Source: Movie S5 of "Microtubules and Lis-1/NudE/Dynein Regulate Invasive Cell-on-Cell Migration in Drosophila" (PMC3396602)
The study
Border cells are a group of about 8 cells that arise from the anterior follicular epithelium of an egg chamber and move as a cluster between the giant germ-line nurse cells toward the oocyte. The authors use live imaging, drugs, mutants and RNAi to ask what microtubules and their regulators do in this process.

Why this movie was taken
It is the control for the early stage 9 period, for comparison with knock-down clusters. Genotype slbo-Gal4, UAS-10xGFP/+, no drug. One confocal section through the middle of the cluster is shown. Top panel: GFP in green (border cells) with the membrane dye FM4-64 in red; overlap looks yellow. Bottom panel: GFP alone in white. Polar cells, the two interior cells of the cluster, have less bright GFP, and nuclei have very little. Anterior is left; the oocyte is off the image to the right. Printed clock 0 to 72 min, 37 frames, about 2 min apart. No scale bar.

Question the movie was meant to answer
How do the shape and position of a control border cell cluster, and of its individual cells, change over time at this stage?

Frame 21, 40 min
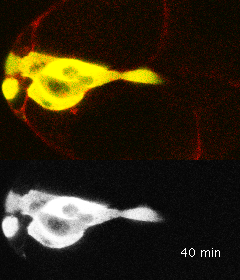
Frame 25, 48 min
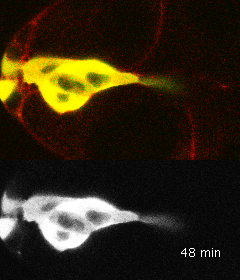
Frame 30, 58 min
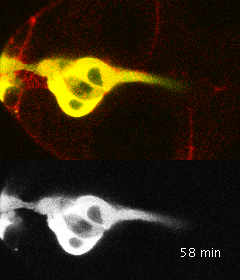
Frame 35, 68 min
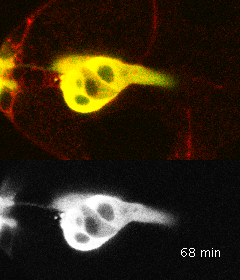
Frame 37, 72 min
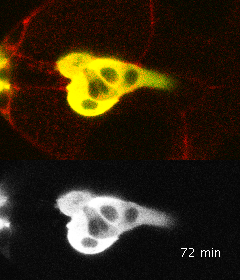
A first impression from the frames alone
The late-detaching flank cell becomes a dumbbell with an equally dim foot: one cell torn in two, or two cells joined by a stretched bridge. Seen: the dim flank cell narrows between a front body containing the nucleus and a foot at the epithelium with similar GFP level and no clear nucleus. The connection thins to a strand, and the foot stays behind after 72 min. This trailing cell is also among the dimmest non-polar cells. Inference: the foot may be cytoplasm abandoned by the cell, or a separate epithelial cell. Matched GFP would fit shared cytoplasm. Established: Drosophila follicle cells can be linked by somatic ring canals that pass cytoplasmic GFP, so a persistent intercellular bridge could act as a last tether. Lower slbo-driven GFP might also mark a cell with weaker border-cell identity that detaches late, although one cell cannot show a correlation.

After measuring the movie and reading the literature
Last border cell stays tied to a foot
In one normal fly egg chamber, the last, dimmer cell of a departing border cell cluster stays joined to an equally dim lump on the front wall by a neck that thins to a thread and is lost about 70 minutes in, but this single optical slice cannot show whether lump and cell were one cell or two.

Border cells leave the anterior follicular epithelium as a cluster, and every cell must let go of the wall. In this one control movie the last to let go is a dim flank cell, and the reader's description holds. From frame 17 its nucleus moves away from the outer edge (5-9 px up to frame 16, 38-39 px by frames 23-24), leaving a foot at the wall. The neck falls from 22-30 px in frames 20-24 to 4 px in frame 31, and a thread on a steady row persists to frame 36, about 70 min, but is not detectable in frame 37. Foot and body GFP agree within about 13% in frames 17-29, drifting to 1.07-1.26 later, when the foot is cut by the image edge. No nucleus is seen in the foot.

Whether this is one cell torn or two cells parting cannot be told. The needed tests are a membrane between foot and body, a z-stack and GFP exchange. Only the first could be tried, and it failed its control: the tight contact between the two polar cells shows neither a GFP dip nor a clear FM4-64 line, although the looser foot/oval contact is found. The unbroken wide neck is therefore weak evidence. Section area speaks against a simple one-cell reading: the whole cell measured 690-851 px before, but foot plus body measured 1010-1202 px in frames 20-23, the body alone being 648-690 px. Mild steps in GFP and red residual at the foot/body join also fit two cells. For one cell stand the gradual necking and the nucleus leaving its own outer rim. I give 47% to one cell, 45% to two, 5% to a ring canal and 3% to artefact. The ring canal has no positive support: the neck starts far too broad, and equal GFP needs no exchange.

A thread at detachment recurs in 1 of 5 other movies, control S2, joining ends that look unequal in GFP; the other four cannot test it.

The source passages read do not discuss this rear event, but Fig. 3F shows a similar stretched back cell in a stathmin clone, and Fig. S3 shows dim anterior cells just behind a control cluster. PMC9519887 already counts trailing cells and mentions stretched linking cells. What remains is the timed thinning of one foot-to-cell neck; abandonment of a basal piece and the link between low GFP and late detachment are untested.

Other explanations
1. Separate slbo-positive anterior cell that stays, linked by a stretched contact or retraction fibre (about 45%). For: area budget; GFP-positive cells stay at the anterior wall in S2-S4 and dim ones lie just behind the control cluster in the Fig. S3 stills; the S2 thread joins ends that look unequal. Against: the gradual, wide early neck and the missing nucleus, neither decisive in one section.
2. Sister cells joined by a somatic ring canal that becomes the tether (about 5%). For: near-matched GFP; follicle-cell ring canals exist (established knowledge). Against: the neck begins 22-30 px wide and thins progressively; one driver gives equal GFP without exchange; no marker.
3. Focus or display artefact (about 3%). Thinning over more than 10 frames and a thread on a steady row in 6 frames argue against it, but final loss at 72 min may be loss of focus.
Low GFP marking weak border-cell identity and late detachment: n = 1, untested.

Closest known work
PMC3396602 (source, opened): nearest in shape. Fig. 3F, a back cell stretched to the anterior; differs in being a stathmin-mutant clone that does not detach during the movie.
PMC9519887 (opened): nearest in biology. Wild-type border cell delamination, ended when 'the entire cluster, including trailing cells, has detached'; Methods mention 'stretched cells that linked border-cell clusters'. The passages found describe no foot or thread; its figures were not viewed.
PMC11473597 (not opened; abstract): retraction fibres and migrasomes, precedent for trailing threads.
PMC5653239 (not opened; abstract): delaminating vertebrate neurons shed apical membrane by abscission; other tissue, apical end.
PMC6718686 (not opened; abstract): rear contractility in border cell clusters.
Two ring-canal searches returned no open paper on bridges in border cells.
Left as new: only the timed thinning and loss of a foot-to-cell neck in one control cluster.

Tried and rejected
- Seam search in GFP and in FM4-64 after subtracting GFP-correlated red: finds the foot/bright-oval contact (GFP dip to about 90-150, red up to +65), which includes a gap, but misses the tight polar-cell contact. Rejected as a test of one cell or two. A check's red-ratio image used a wrong panel offset and is discarded; the S7 residual in a check assumed the same offset without checking and is not used.
- Red rising at the neck from frame 25: not a septum by itself, since membranes beside a thinning neck give the same.
- Bright perinuclear rim as a cell boundary: not diagnostic, because the far side of the same nucleus is also dimmer.
- Matched GFP as proof of shared cytoplasm: polar cells are about as dim, and the driver is the same.
- Area conservation as support for one cell: came out against it.
- Bright oval at the wall near x = 5-15, frames 9-20: may be another piece or cell left behind; unresolved.

